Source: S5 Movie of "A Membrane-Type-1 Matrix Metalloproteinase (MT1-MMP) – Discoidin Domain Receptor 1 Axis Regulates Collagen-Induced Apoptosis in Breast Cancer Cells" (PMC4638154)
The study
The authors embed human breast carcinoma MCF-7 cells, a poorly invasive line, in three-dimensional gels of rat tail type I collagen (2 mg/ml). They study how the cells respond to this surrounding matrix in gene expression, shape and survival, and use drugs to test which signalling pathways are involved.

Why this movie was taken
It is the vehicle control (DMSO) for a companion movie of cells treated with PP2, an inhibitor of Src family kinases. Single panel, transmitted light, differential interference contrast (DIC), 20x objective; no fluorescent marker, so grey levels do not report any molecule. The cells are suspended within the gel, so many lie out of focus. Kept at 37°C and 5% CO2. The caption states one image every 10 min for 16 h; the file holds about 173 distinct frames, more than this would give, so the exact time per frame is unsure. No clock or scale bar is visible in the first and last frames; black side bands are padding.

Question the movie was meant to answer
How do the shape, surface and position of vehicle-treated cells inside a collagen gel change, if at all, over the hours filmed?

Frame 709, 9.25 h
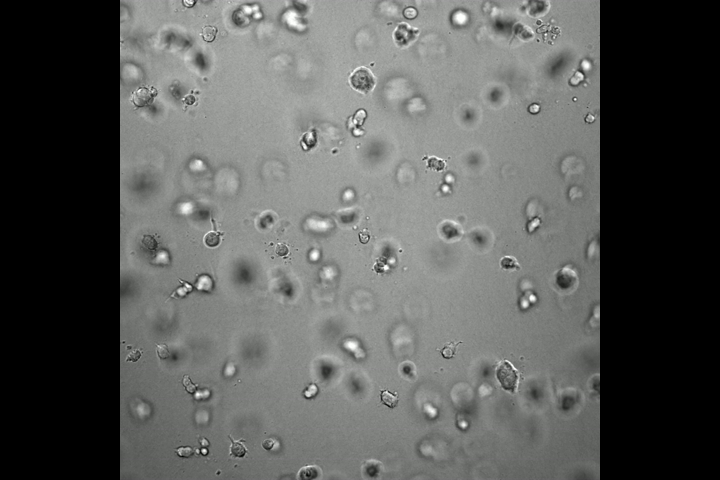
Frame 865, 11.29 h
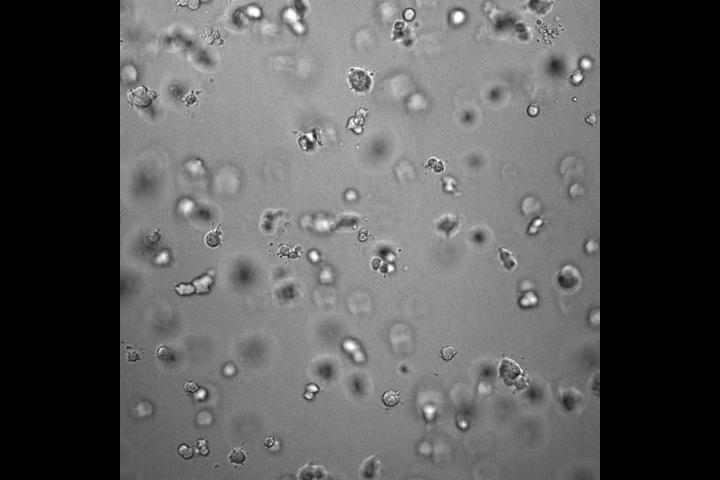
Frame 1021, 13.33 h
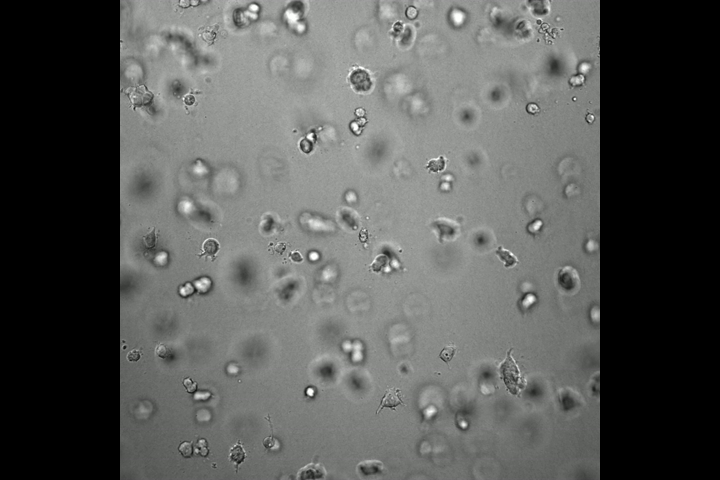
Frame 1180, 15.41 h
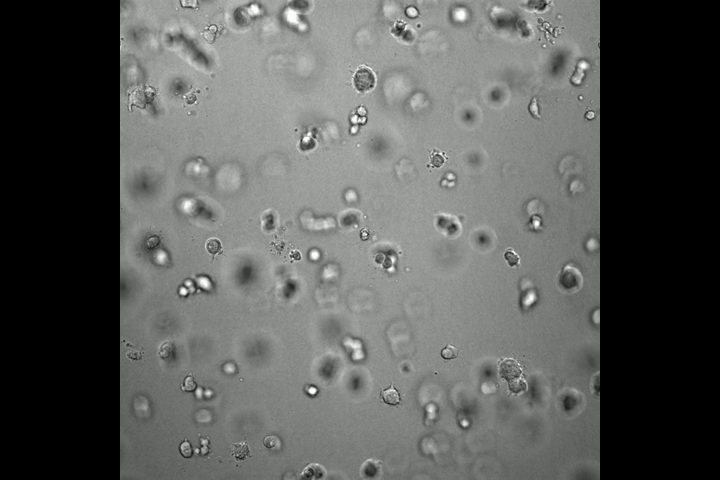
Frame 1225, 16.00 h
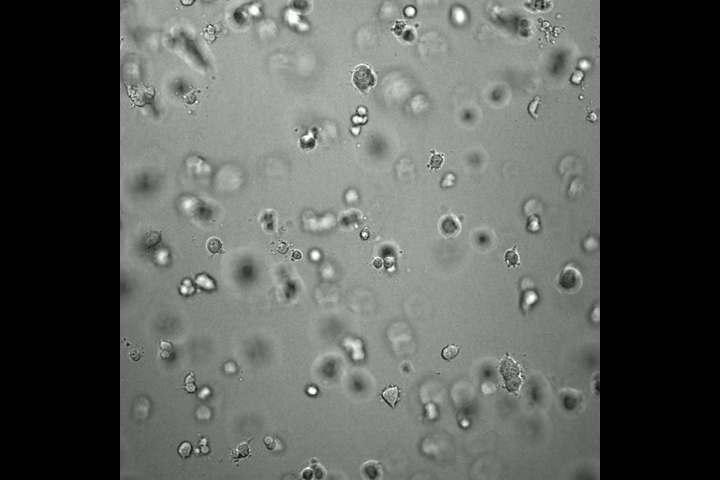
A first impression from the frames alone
Separate rounded cells become one elongated oblique cord or spindle late in the movie. Frames: early on this region holds separate rounded dark bodies. From about 10.5 h they look increasingly continuous, and by 13.3-16 h they form a straight oblique rod several cell widths long. It is the most elongated structure in the field and is absent from the notes, which report mainly compact cells that do not hold a direction. Inference: cells may be aligning along a shared, tension-aligned collagen bundle, or one cell may be undergoing sustained elongation. Defocus could also blur neighbours into a false rod.

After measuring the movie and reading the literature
Row of blurred cells joins up, not longer
In one out-of-focus group, three breast cancer cell bodies that already lay in an oblique row at the start came to look joined late in the film, but the row became slightly shorter rather than longer.

First, what cannot be settled: no membrane label, z-stack or fibre image exists for this movie, so cell contact, depth overlap and collagen alignment are untested. Everything below concerns one group of cells.

The dark object near the upper left is a row of about three out-of-focus bodies, already oblique in the first image. I viewed all 99 distinct images. The gaps between the bodies fill over the film: the brightest point between the outer two falls from about 1.02 to 0.69 of background, and both of its neighbour pairs show it in a second measure. From frame 976 on the row is one object at the main threshold. That part of the first reader's observation is real.

The row does not lengthen. Its span falls from 68 to 59 pixels and its mean width is unchanged. Its mean direction shifts from 49 to 53 degrees, though single images vary from 39 to 61. Joining is neither late-only nor one-way: the bodies join at frames 202-277 and split at 937-964. The late rod is often bent or beaded, and is the longest dark mask by a small margin only.

I read this as an ordinary group of cells changing shape and clumping. Another group in the same movie, in focus, also tightens into a clump, with a boundary still visible. The main rival is overlap in depth. Field drift, field sharpness and simple blur do not explain the change, and other out-of-focus cells do not broaden together. Two things speak for the rival: the row's darkest points become slightly lighter, and a nearby debris dot looks less sharp late, although tracking it failed. Elongation of one cell is contradicted by the shrinking span and the splitting. Nothing measured calls for a collagen bundle.

Across the movie 4 of 8 early-separated dark pairs pass the closing test, two of them this row; in the PP2 movie 2 of 45 pass, and the one viewed is a cell spreading over a faint neighbour. With one movie each and shared cells, this says nothing about the drug.

The paper describes compact, spherical control cells, and its fixed images show touching control cells and a cord only in MT1-MMP cells. Coalescence of tumour clusters in 3D culture is known. What remains is one unlabelled example, of low interest.

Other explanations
1. Cells at different depths overlapping in projection, or a local depth change (about 24%). For: always out of focus; darkest points slightly lighter late; a debris dot nearby looks sharper early than late, though its tracking failed. Against: sampled whole-field drift is at most 2.4 px and sharpness does not fall (it rises, Spearman 0.76); blurring separated frames 112, 139 and 163 by 3 px leaves gaps at 0.95-1.01 while cell bodies fade to 0.51-0.53, unlike the late frames; four other out-of-focus bodies show no common broadening. Gaussian blur does not model DIC defocus, so this rival is weakened, not excluded.
2. Alignment on a tensed collagen bundle (about 5%). For: mean direction persists. Against: direction is present from frame 1, the row bends and shortens, no fibre is seen. Fibre imaging, the needed test, does not exist for this movie.
3. Sustained elongation of one cell (about 1%). Against: three bodies for hours, falling span, splitting at 937-964.

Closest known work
Nearest: PMC4607978 (opened by passages): tumour cell clusters in 3D culture aggregate and coalesce over time. Same: neighbouring bodies join. Differs: population scale and a chemotaxis explanation, neither tested here.
PMC4638154 (source, opened by passages and figures): same cells and gel, touching groups fixed in Fig 8C and a cord in MT1 cells in Fig 8D; gap closing not followed.
PMC2897802 (opened by passages): MCF-7 alone in collagen mostly die and survivors form round clusters over weeks; elongated structures with fibroblasts.
PMC3972096 (opened by passages): MCF10A elongation correlates with imaged local fibre alignment over days; structures merge over time.
PMC8115695, PMC8550756 (search abstracts only, not opened): collagen reorganisation during mammary elongation.
Left as new: only one unlabelled example of a row that keeps its mean direction while its outlines join.

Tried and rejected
Frame repeats or splices as the cause: 99 distinct images, no splice seen. Field drift and global focus loss: not found. Simple blur of early frames: does not reproduce the late row. Debris dot as a focus marker: tracking failed twice, so local focus is not settled. Rising aspect ratio: flat at threshold 0.90, falling at 0.86 and 0.82. Growth of the largest connected piece (35 to about 60 px) is parts joining, not lengthening. Gap closing as a property of the row alone: rejected, since another group passes the same test. My earlier statement that PP2 neighbours stay separate was by eye in two crops; the count is 2 of 45 pairs passing, at least one of them not a true case.

